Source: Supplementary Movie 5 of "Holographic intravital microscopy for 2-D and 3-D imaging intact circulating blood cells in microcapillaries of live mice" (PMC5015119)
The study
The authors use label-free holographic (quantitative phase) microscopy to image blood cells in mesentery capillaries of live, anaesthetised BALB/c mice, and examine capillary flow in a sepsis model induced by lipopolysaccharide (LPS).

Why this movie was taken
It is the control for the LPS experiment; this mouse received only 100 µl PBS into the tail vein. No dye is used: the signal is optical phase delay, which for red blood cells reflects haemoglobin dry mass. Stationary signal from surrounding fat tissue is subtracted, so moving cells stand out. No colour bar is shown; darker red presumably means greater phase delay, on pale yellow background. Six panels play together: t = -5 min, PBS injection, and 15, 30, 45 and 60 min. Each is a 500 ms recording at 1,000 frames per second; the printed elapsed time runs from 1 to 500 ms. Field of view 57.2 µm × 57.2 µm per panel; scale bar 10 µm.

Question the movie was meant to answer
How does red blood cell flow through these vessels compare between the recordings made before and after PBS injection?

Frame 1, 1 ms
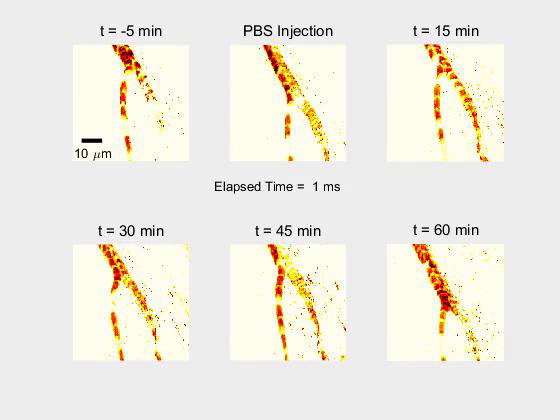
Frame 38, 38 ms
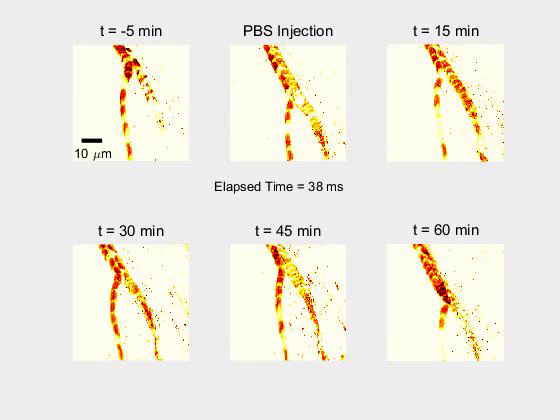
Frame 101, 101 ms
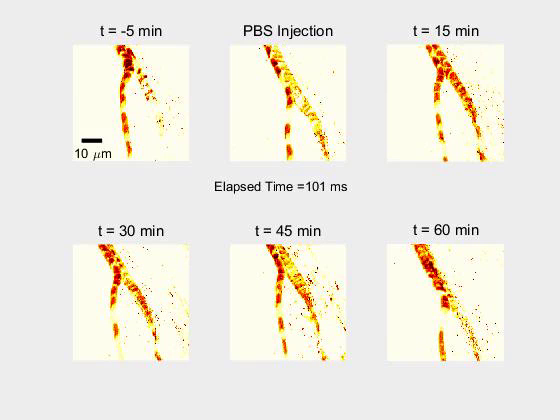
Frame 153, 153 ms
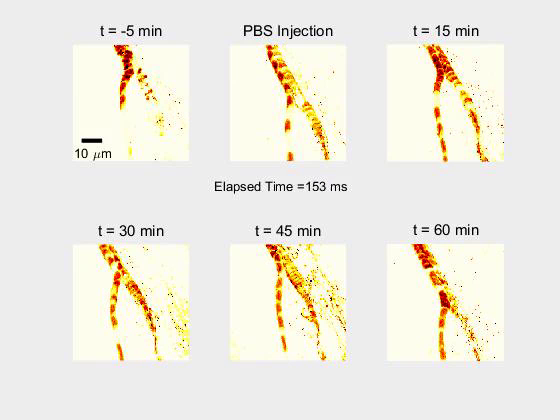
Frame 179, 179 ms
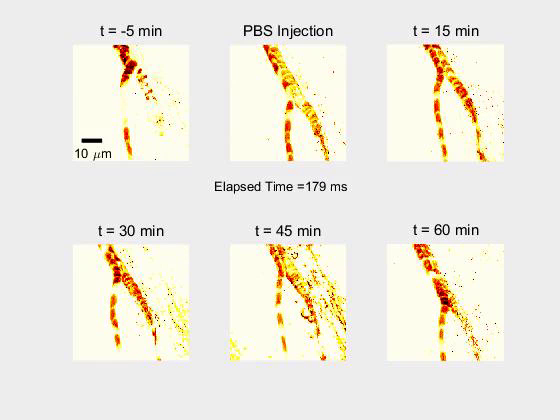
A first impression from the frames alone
Background subtraction may hide a stalled, cell-filled capillary, so the baseline branch may be fuller than it looks. Seen: before injection the oblique branch shows only a broken, fairly evenly spaced row of small spots that hardly moves for about 400 ms; in later recordings the same branch carries a clear stream. Known from the background: stationary signal is subtracted. Inference: motionless red cells would be largely removed with the fat, leaving only edges or residues. The row could therefore be the remnant of a packed stalled column, not a few sparse cells. This matters for the study because arrested capillaries, the feature expected in sepsis, are what this processing would tend to erase, so stalls could be mistaken for empty vessels.

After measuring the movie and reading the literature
Image processing hides a nearly stopped capillary
Before the saline injection one mouse capillary branch was nearly stopped; it looks almost empty, and because the image processing erases anything that barely moves during the half-second recording, it may really have been full of red cells.

The decisive test, the unsubtracted phase of this branch, cannot be run from the movie. What follows separates what is seen from what is inferred.

Seen: two capillaries join and drain into one vessel. Before injection the straight one flows at about 0.6 um/ms, while the oblique one shows a row of spots whose profile barely changes for 300 ms (r at least 0.92) and then shifts about 2 um; a distal piece advances about 3.4 um toward the junction. All 124 near-static pixels of that panel lie around this branch; the other five recordings have 0-3. So 1 of 6 recordings, in one branch of one mouse, shows near-arrest. In the next recording the branch flows. Whether PBS had any part in this is untested.

Shown on other data: the authors remove the time average and then each pixel's minimum, taken as plasma. That holds only if plasma passes every pixel. On Movie 1's unsubtracted phase a plain minimum reproduces their final map (r=0.97). Windows in which cells move 1.7 um keep 26% of the signal, and 0.4 um keeps 8%. The branch itself behaves this way: with only its first 50 ms, spot area falls from 35% to 5%, while the flowing neighbour is unchanged.

Inferred: the branch was packed. Its 3.7 um spot spacing is close to the 2.9-3.2 um left by known cell-filled windows of this branch, and far from the 6.4-7.3 um of single-file cells. Against this, its signal (0.19-0.23) exceeds even the packed windows; a hidden-fill fit does not discriminate; and individual spots keep their shape about as well as intact features do (r 0.66-0.71, between the control groups). Small intact bodies are therefore not excluded, and a plasma gap at 18-24 um is possible. I put a packed column at about 0.65.

In the LPS movie, near-static pixels appear at 45 and 60 min, and 50 ms windows keep 50% of signal against 81% before LPS. PBS -5 min also drops, to 68%. Any bias in the published Hb mass rate is untested; the flow rate uses streak slope.

Fig 3a prints the row without comment, and the plotted path is the straight branch. Loss of stopped cells is familiar from OCT angiography (PMC11249390); what is left as new is its measured size for this holographic method and this one branch.

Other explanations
(a) Small intact bodies, e.g. platelets, fragments or bright parts of cells: ~0.15, not excluded. For: each spot keeps a similar shape through its ~2 um displacement (r 0.66-0.71), and mean signal 0.23 would then need no hidden fill. Against: phase as high as whole red cells (95th percentile 0.68 in both branches); fading and growing bands coexist; a synthetic row moved rigidly gives r 0.96-0.97, though that test had little noise and no deformation. (b) A few sparse stationary red cells: ~0.10. Against: spacing below the 6.6 um mouse red cell diameter quoted in the paper; creeping single-file controls give 6.4-7.3 um and a third of the signal. (c) Scattering or phase noise at the fat edge: ~0.06. Single-pixel speckles beside the branch look like this; against it, the row is inside the later lumen, is ~2 um in spot size and creeps. (d) Tissue drift: ~0.04. Against: straight vessel edge is clean and the two pieces move by different amounts. (e) Frozen or repeated frames: excluded, the straight branch flows in the same frames.

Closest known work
Nearest opened: PMC11249390 (passages). OCT angiography after LPS shows stalled brain capillaries as a sudden intensity decline: same principle that motion-based contrast loses stopped cells, there used as the stall signal. PMC10495839 (passages): stalls seen as stationary RBC shadows in two-photon imaging; short stalls missed by OCT because of time resolution. PMC6042878 (passages): OCTA senses scatterer dynamics, and complex subtraction removes static signal. PMC3224481 (abstract only): stopped-flow capillaries beside well-perfused ones in sepsis. Left as new: a measured size of the loss for per-pixel minimum subtraction in holographic phase imaging, and one near-stopped branch in this control movie.

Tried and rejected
Hidden-background fit: controls improve too. Early/late anticorrelation: -0.04, overlap at chance; controls span -0.31 to 0.12. Whole-row shift correlation: superseded by per-spot matching, which is non-discriminating. Direction of the proximal creep: unresolved. Lumen width: 4.6 um against 5.1-5.6 um later, not decisive. Background from another recording: not possible, subtracted values only. LPS window loss is not specific to sepsis: PBS panels range 68-83% at 50 ms and PBS -5 min is 68%.

